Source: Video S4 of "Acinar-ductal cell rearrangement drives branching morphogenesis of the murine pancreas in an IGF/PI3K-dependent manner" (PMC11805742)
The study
The authors culture pancreatic buds from E12.5 mouse embryos on fibronectin-coated glass, film them live and perturb signalling and the cytoskeleton, to learn how acinar and ductal cells rearrange as the organ branches.

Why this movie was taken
It belongs to a test of actomyosin contractility. An R26-mTmG explant was cultured with siR-actin (F-actin probe, green), which was washed out 1 h before imaging, then filmed in the Rho kinase inhibitor Y-27632 (10 µg/ml). Red is membrane tdTomato, described as marking epithelial cells. The first frame shows both channels and the last shows green alone, so the sequence may be replayed by channel. Confocal stacks of 5 slices, 6 µm apart, were taken every 15 min for 15 h with a 20× objective. No clock or scale bar is visible in those frames.

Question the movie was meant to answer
With ROCK inhibited, what happens over time to the outline of the epithelium, including any clefts (indentations) between acini, and to F-actin?

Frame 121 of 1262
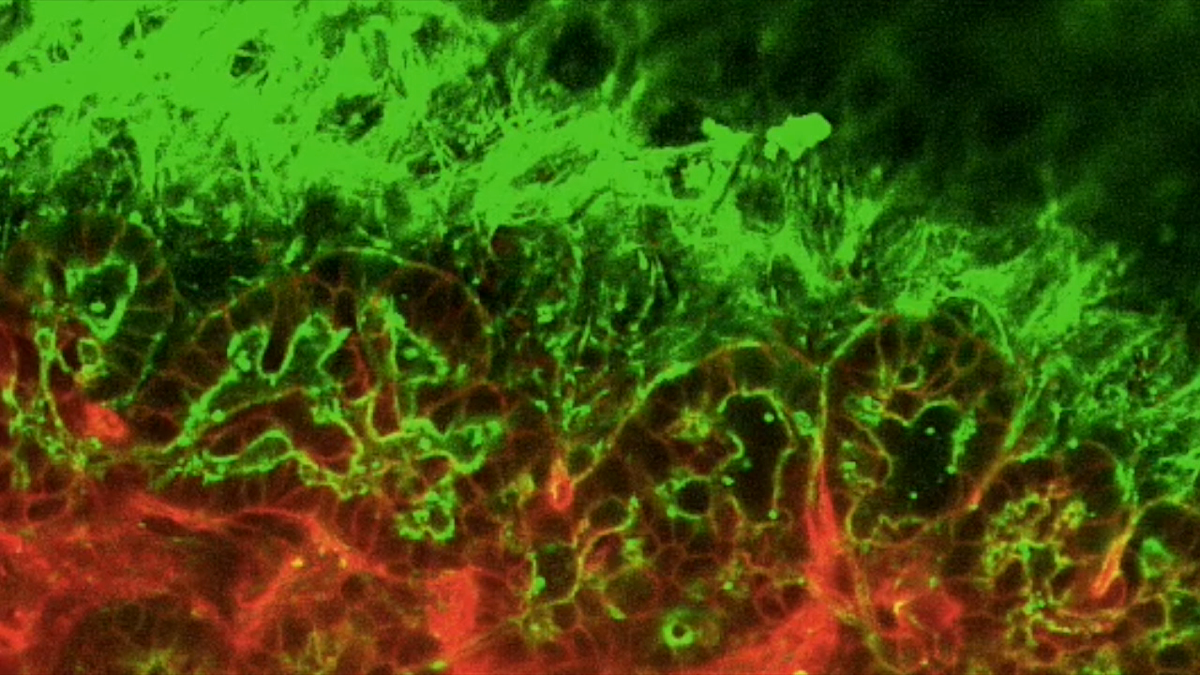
The pancreatic epithelium is partway through branching: rounded acini bulge toward the surrounding mesenchyme, with clefts pinched between them. Membrane tdTomato outlines the cells, many of them tall and arranged around lumens. siR-actin shows that F-actin is concentrated on the apical faces lining these lumens, some open and others narrow and convoluted. A thinner F-actin layer follows the basal outline of several acini and runs into the cleft between the two neighbouring domes, where their basal surfaces lie almost together.

Outside, spread cells, probably mesenchymal, carry dense, fibrous F-actin resembling stress fibres; the signal is saturated there, so levels cannot be compared. Intensely tdTomato-positive strands fill the cleft bases and lie beneath the acini. Because unrecombined mTmG labels all cell types, these may be stromal or vascular rather than epithelial.

In other epithelia, ROCK activates myosin II, so actin cables generate tension. In embryonic salivary gland, clefts need this contractility to deepen, and 10 µM Y-27632 cut cleft depth sharply over 24 h (PMC3836695). If pancreatic clefts work the same way, they should stop deepening or become shallower, and the outline should smooth; mesenchymal stress fibres should also thin, so the effect need not be purely epithelial. The title card gives Rock inhibitor at 10 µg/ml, so the clefts and polarised actin seen here are a first view under the drug, not an untreated baseline.

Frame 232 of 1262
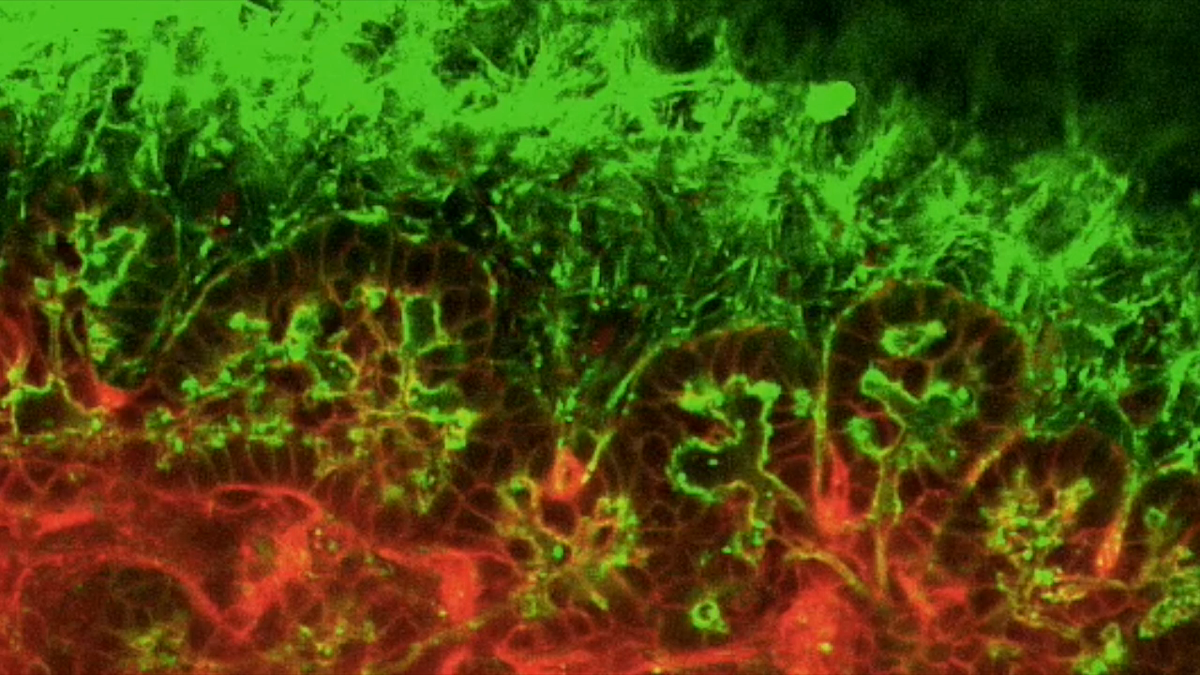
The acini keep their rounded outline and deep clefts while their lumens change rapidly. Both large open lumens in the neighbouring domes collapse in one abrupt step to narrow, folded slits. The left dome's lumen then partly reopens, and the broad acinus further left also narrows, widens and narrows again. Cells keep F-actin on these apical faces, which look thicker where the membranes crumple together. Such fast, reversible collapse suggests fluid draining through connected lumens or leaky junctions rather than growth; a small focal shift could contribute.

In the right dome, a small ring of apical F-actin surrounded by radially arranged cells becomes an elongated slit, probably a side lumen extending.

The cleft shows no sign of shallowing: basal F-actin still lines it, and the right dome's tip moves slightly outward. Mesenchymal F-actin becomes patchier near the domes, consistent with weakening stress fibres, although fading of the washed-out probe could look similar. So far, cleft loss is not visible.

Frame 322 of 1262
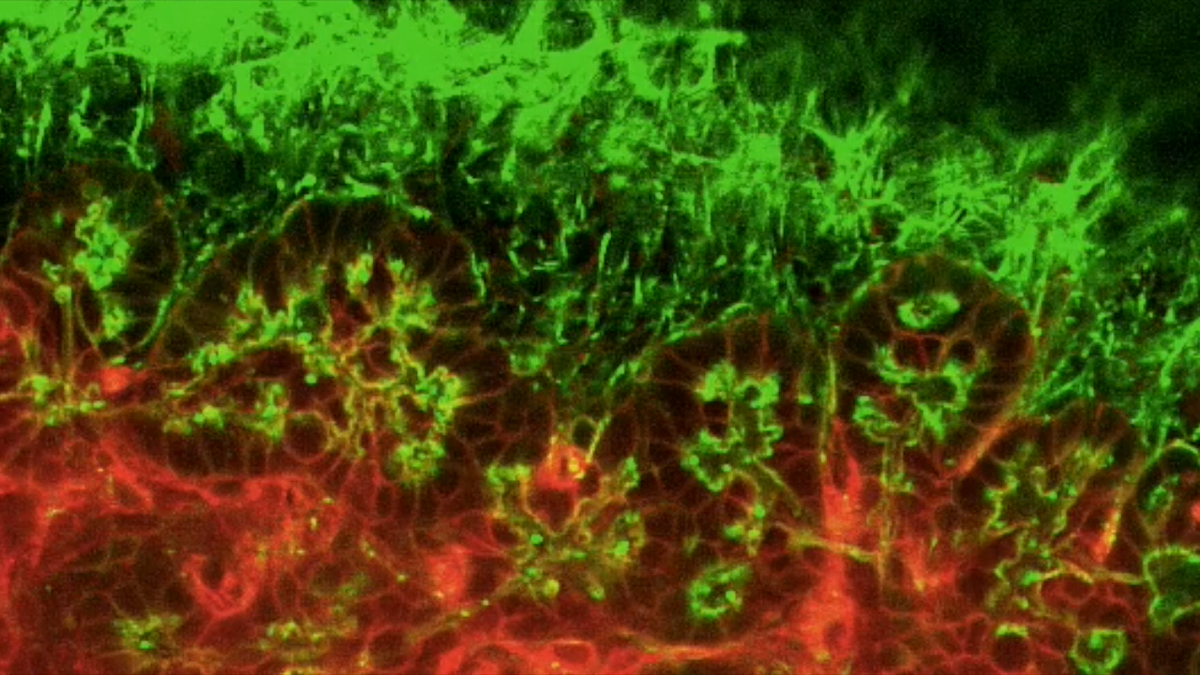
The acini keep remodelling their lumens, but no longer in step: some narrow while neighbours open. In the left dome, the partly reopened lumen narrows into branching, folded channels, and the broad acinus loses its open pocket. Meanwhile the right dome's side lumen widens into an oval, and small lumens at the base of the left dome and near the far-right acini also enlarge. The side lumen's slit phase was therefore temporary, and a row of cells still separates it from the deeper lumen in this plane. Local fluid redistribution and softened apical cortices could both contribute, but neither is measured here.

The narrow cleft between the domes persists, and the right dome's tip advances further. A shallower indentation does change. On the broad acinus's flank facing the notch, a side lobe was set off from the main lobe by paired tdTomato-positive membranes running inward from a corner. By about frame 250-290 these give way to ordinary cell borders, and only the corner remains. A shallow cleft losing its hold under ROCK inhibition would look like this, though tissue leaving the focal plane could too.

F-actin on the left dome's outer flank becomes less continuous, and mesenchymal fibres near the acini thin into scattered bundles, from weaker stress fibres or probe loss. Even so, F-actin stays concentrated apically, so polarity appears intact.

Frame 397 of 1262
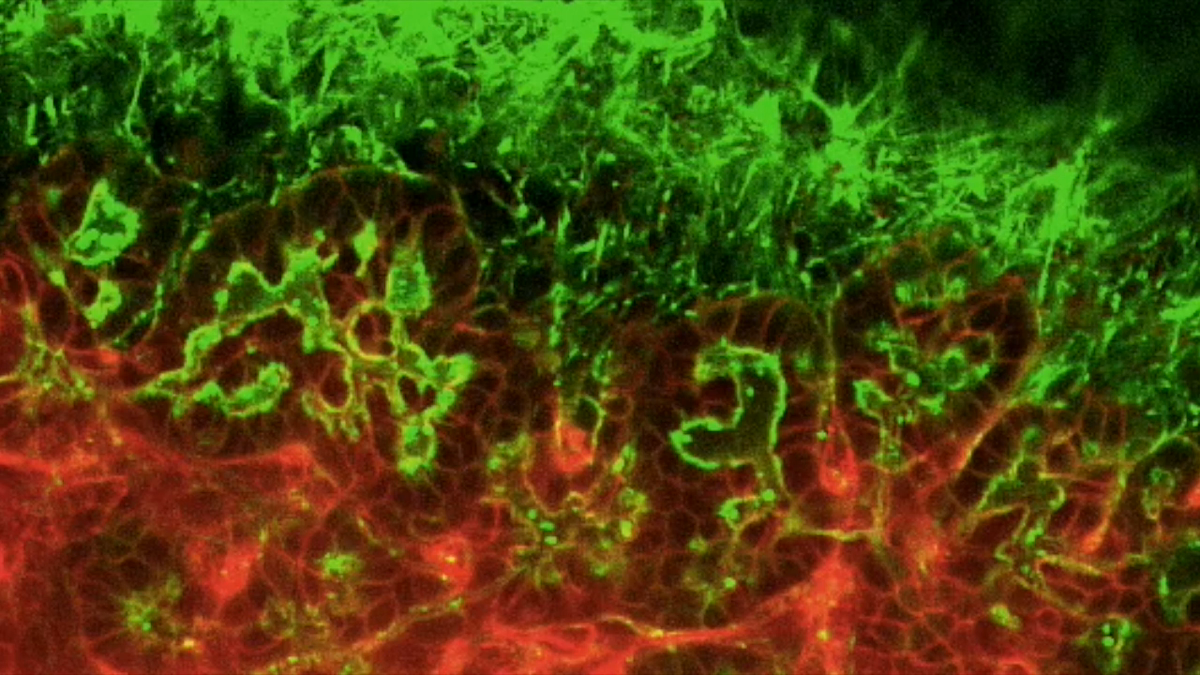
The acini refill and connect their lumens, but not all together. The left dome's folded channels begin to join around frame 337 and by 382 form an open, C-shaped cavity, and its crumpled apical F-actin becomes a smoother lining. In the broad acinus, beaded apical patches resolve into continuous branching channels, with slight widening on the far left too. Meanwhile the right dome's side lumen narrows after briefly widening, and the small lumen at the left dome's base closes. This fits fluid redistribution unfolding compliant apical membranes, though tissue moving through the focal plane could mimic part of it, especially at the right dome's blurred tip.

The left dome's outline also shifts: its top broadens, and its shoulder spreads toward the broad acinus and narrows the notch between them. The shoulder loses its sharp basal edge as it does so, so cells from another level may be entering the plane rather than the dome itself changing shape. The notch keeps its base at the bright tdTomato strand, with F-actin along both walls and mesenchyme still inside, so it has not closed. F-actin along the clefts becomes more beaded, perhaps from weakened basal cables or probe loss, while distinct mesenchymal bundles remain.

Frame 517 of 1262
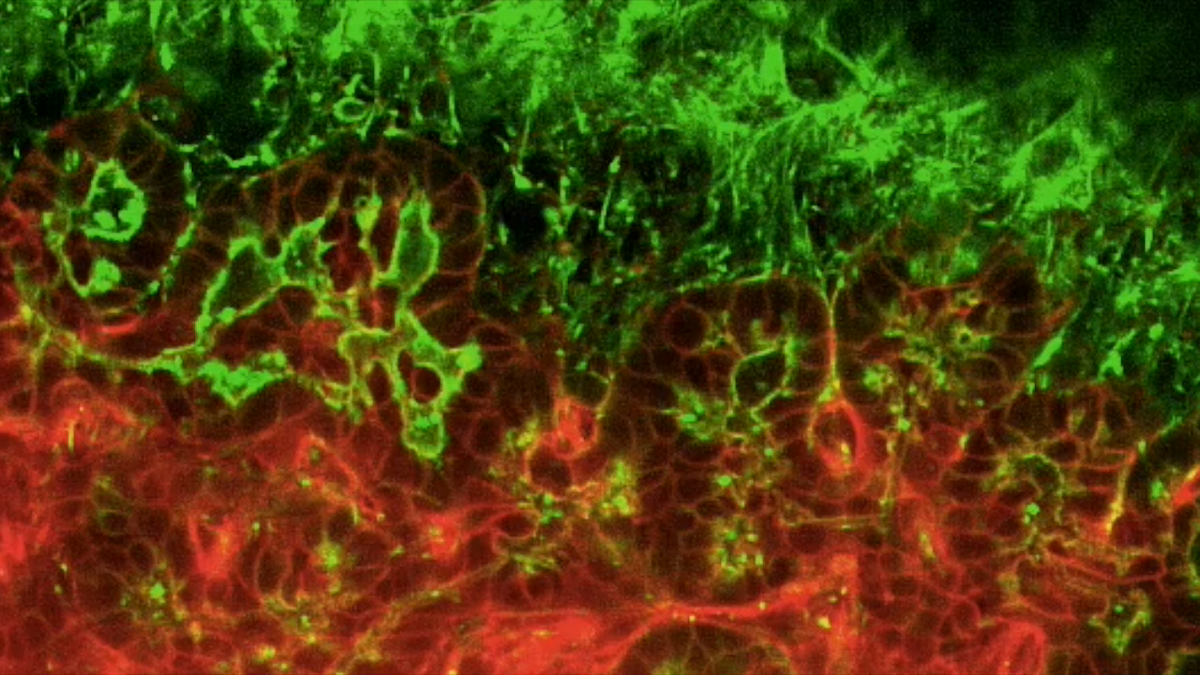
The acini again change their lumens out of step. The left dome's C-shaped cavity holds until about frame 437, then folds arm by arm, the lower arm first, over three or four images; by 517 only a small closed pocket is open. At the stated 15 min per image that is nearly an hour, much slower than its first collapse. The right dome's side lumen widens into a smooth oval, then fades as its deeper lumen breaks into apical foci. Its tip blurs at the same time, so tissue moving out of focus may explain that loss. Meanwhile the broad acinus's channels distend, and the far-left acinus bulges further outward. Local drainage and refilling remain plausible, but fluid flow is not measured.

Clefts persist. The notch beside the broad acinus is a mesenchyme-filled V again, so its narrowing was temporary. The left dome's shoulder regains a smooth slope around 457-487, but by 517 its roof is nearly flat and meets the inter-dome cleft at a squared corner. F-actin still lines that cleft, whose tdTomato-bright base resolves into a hollow ring, perhaps a vessel in cross-section. Mesenchymal bundles near the notch become sparser, from weaker stress fibres or probe loss.

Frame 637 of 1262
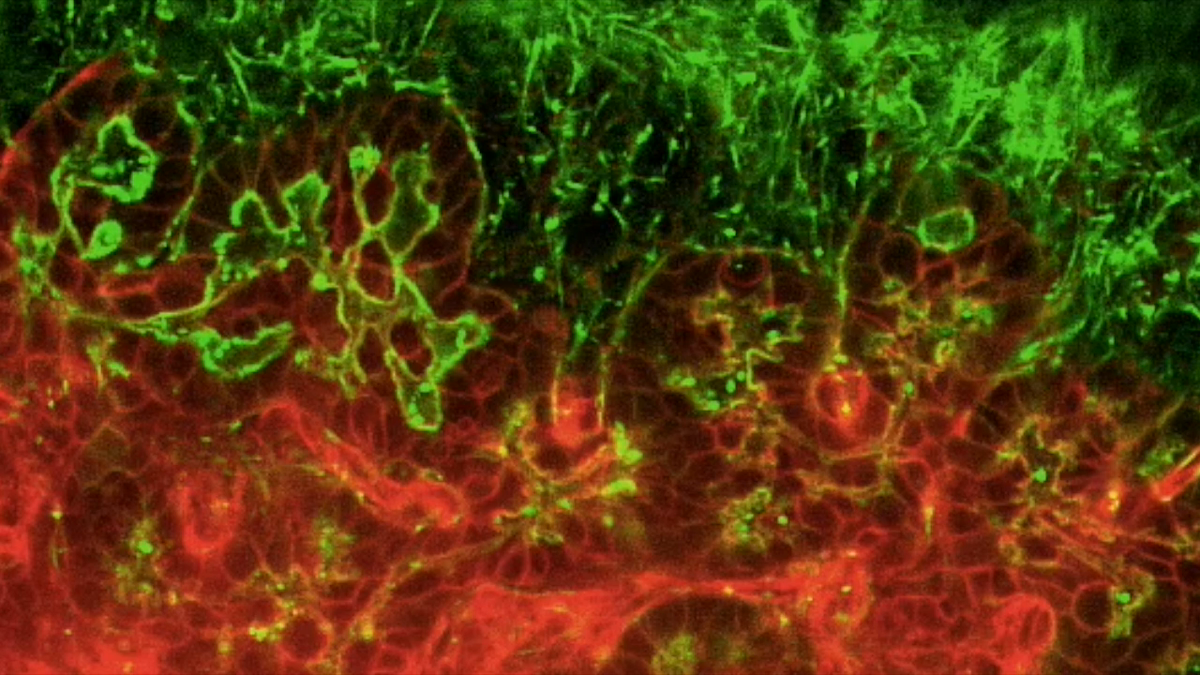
The acini keep their clefts while their lumens continue to change independently. The left dome's small pocket folds up, reopens by frame 597 into a cavity bounded by smooth apical F-actin, then crumples again by 637. The broad acinus stays open, though its left channels narrow, so this is not one organ-wide pressure swing; local draining and refilling of soft-walled lumens remains my guess.

In the right dome's tip, a hazy actin patch sharpens into a closed ring surrounded by epithelial cells. This supports focal movement as the reason the side lumen faded earlier, though a new lumen is possible.

The notch beside the broad acinus now extends as a narrow channel with F-actin along both walls to its tdTomato-bright base. Basal F-actin is also clearer on the broad acinus's outer flank, weakening my earlier suggestion of progressive basal-cable or probe loss there. Mesenchymal fibres nearby separate further into short bundles; stress-fibre loss under ROCK inhibition is one reading, but thinning alone cannot show that the drug caused it. The acini move outward, but deeper tissue shifts too, so little of this is clearly growth.

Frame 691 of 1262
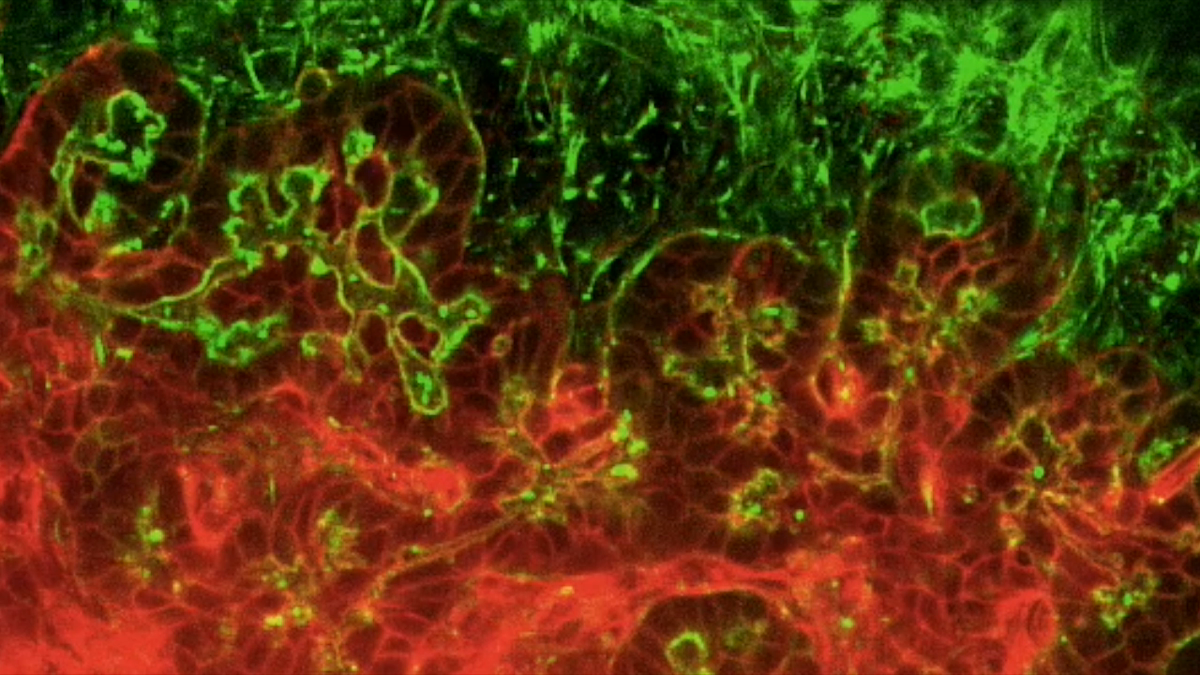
The acini keep cycling their lumens with the clefts intact, and narrowing now dominates on the left. The left dome's lumen reopens around frames 655-664, then folds again into scattered apical F-actin foci from about 673. In the broad acinus, open channels shrink to rounded loops and the crescent-shaped lumen beneath them crumples, mostly after 664. The far-left lumen only becomes more beaded. Thicker-looking F-actin at folded surfaces probably reflects bunched membrane rather than new assembly. Repeated collapse would fit leakage or drainage from compliant lumens, but neither fluid flow nor tension is measured.

Basal F-actin forms a clearer arc over the left dome and still lines the inter-dome cleft, further weakening my idea of steady basal loss. The notch beside the broad acinus narrows without disappearing. A rounded cell with cortical F-actin appears at that acinus's outer edge, possibly mitotic or detaching. A sharp apical ring emerges in a deeper acinus, through lumen opening or focal movement.

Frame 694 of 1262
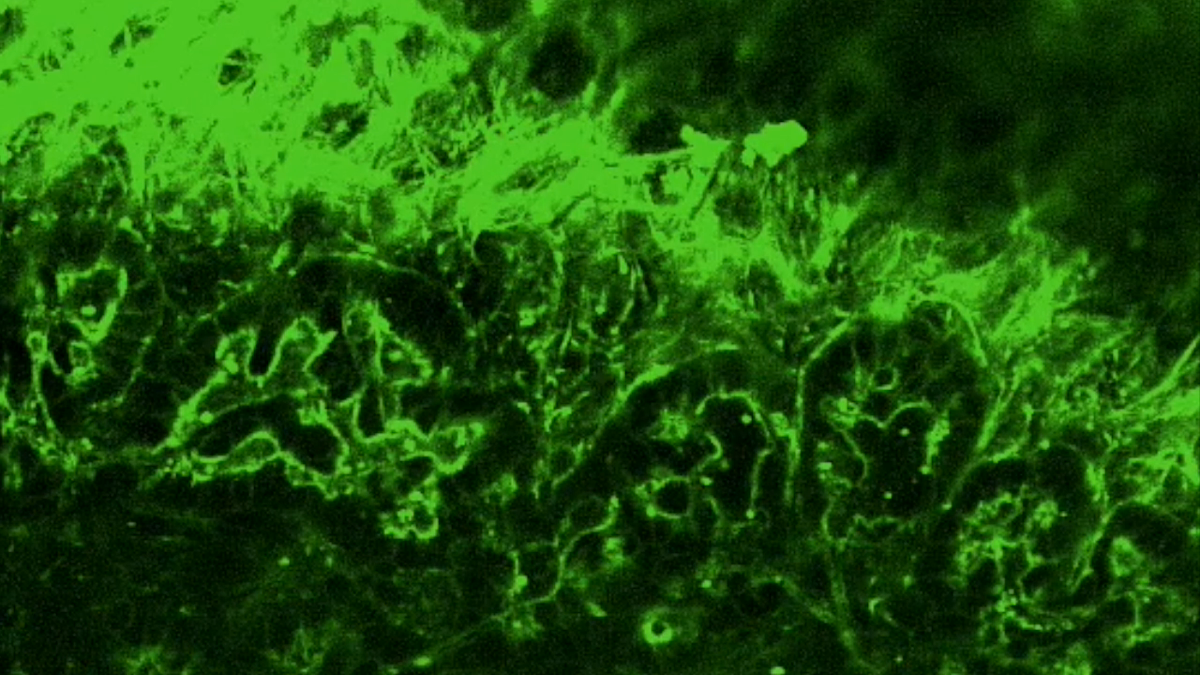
The pancreas has not abruptly refilled its lumens or rebuilt its stress fibres here: the same images restart with siR-actin alone. The starting anatomy returns, with a wide open lumen in each neighbouring dome, the small apical ring in the right dome, and dense mesenchymal F-actin.

The restart does allow a start-to-end comparison. At the start, mesenchymal cells pack saturated, fibrous F-actin close against the acini; by the end, short, scattered bundles remain in that zone, while brighter fibres persist further out. Signal in this near zone falls by roughly 50-60%, while the brightest apical F-actin falls only about 10%. That looks like selective stress-fibre loss, but in the study's DMSO film the near zone also falls by about half, with a similar apical drop. The thinning therefore cannot be credited to ROCK inhibition; spreading tissue and changing depth are enough to explain it.

The acini end much further outward, but deep tissue covers about 70% of the same distance, so most of this is whole-tissue displacement.

The inter-dome cleft is lined with F-actin and about as deep at both ends, and the notch beside the broad acinus survives, narrower. In this plane the acini therefore keep their established clefts and apical F-actin, weakening my initial expectation of a smoother outline; but no new cleft has cut into any acinus either.

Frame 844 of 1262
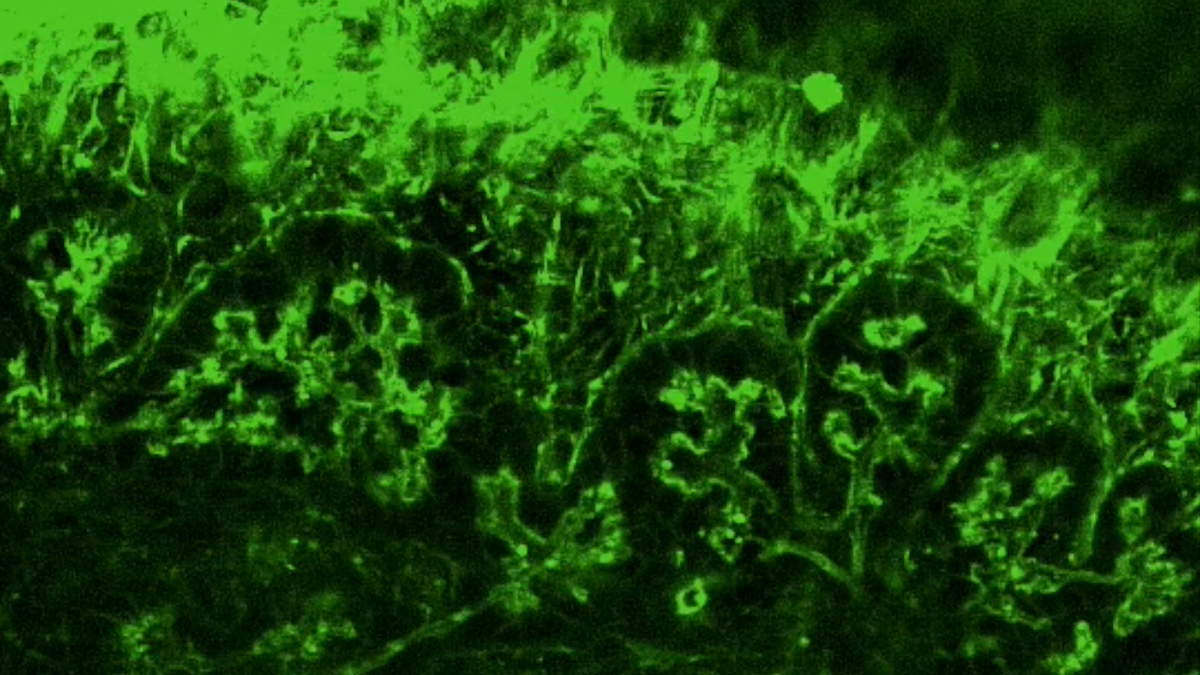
The acini replay their early lumen collapse, and siR-actin alone shows that it spreads unevenly. The broad acinus and the deeper branch beside the left dome are already folding by frame 719, while both domes stay open; the domes then collapse together at 727, between one image and the next. I had described only the domes' single abrupt step, so drainage may not have begun there. At the stated 15 min per image, each dome empties within about 15 min. That speed fits fluid loss from soft-walled lumens better than cell rearrangement, and mouse pancreatic epithelium at E11.5-E13.5 is leaky to 10 kDa dextran, sealing only around E15.5 (PMC12807866). Neither flow nor tension is measured here. The left dome then partly reopens into winding channels, and the broad acinus reopens from about 742 to 790, roughly an hour, before folding again.

Basal F-actin remains continuous along the inter-dome cleft and becomes clearer over the broad acinus, so losing lumen volume does not flatten the acini or erase the cleft here. Mesenchymal fibres beside the domes separate into thinner bundles, through weaker stress fibres, probe loss or tissue spreading.

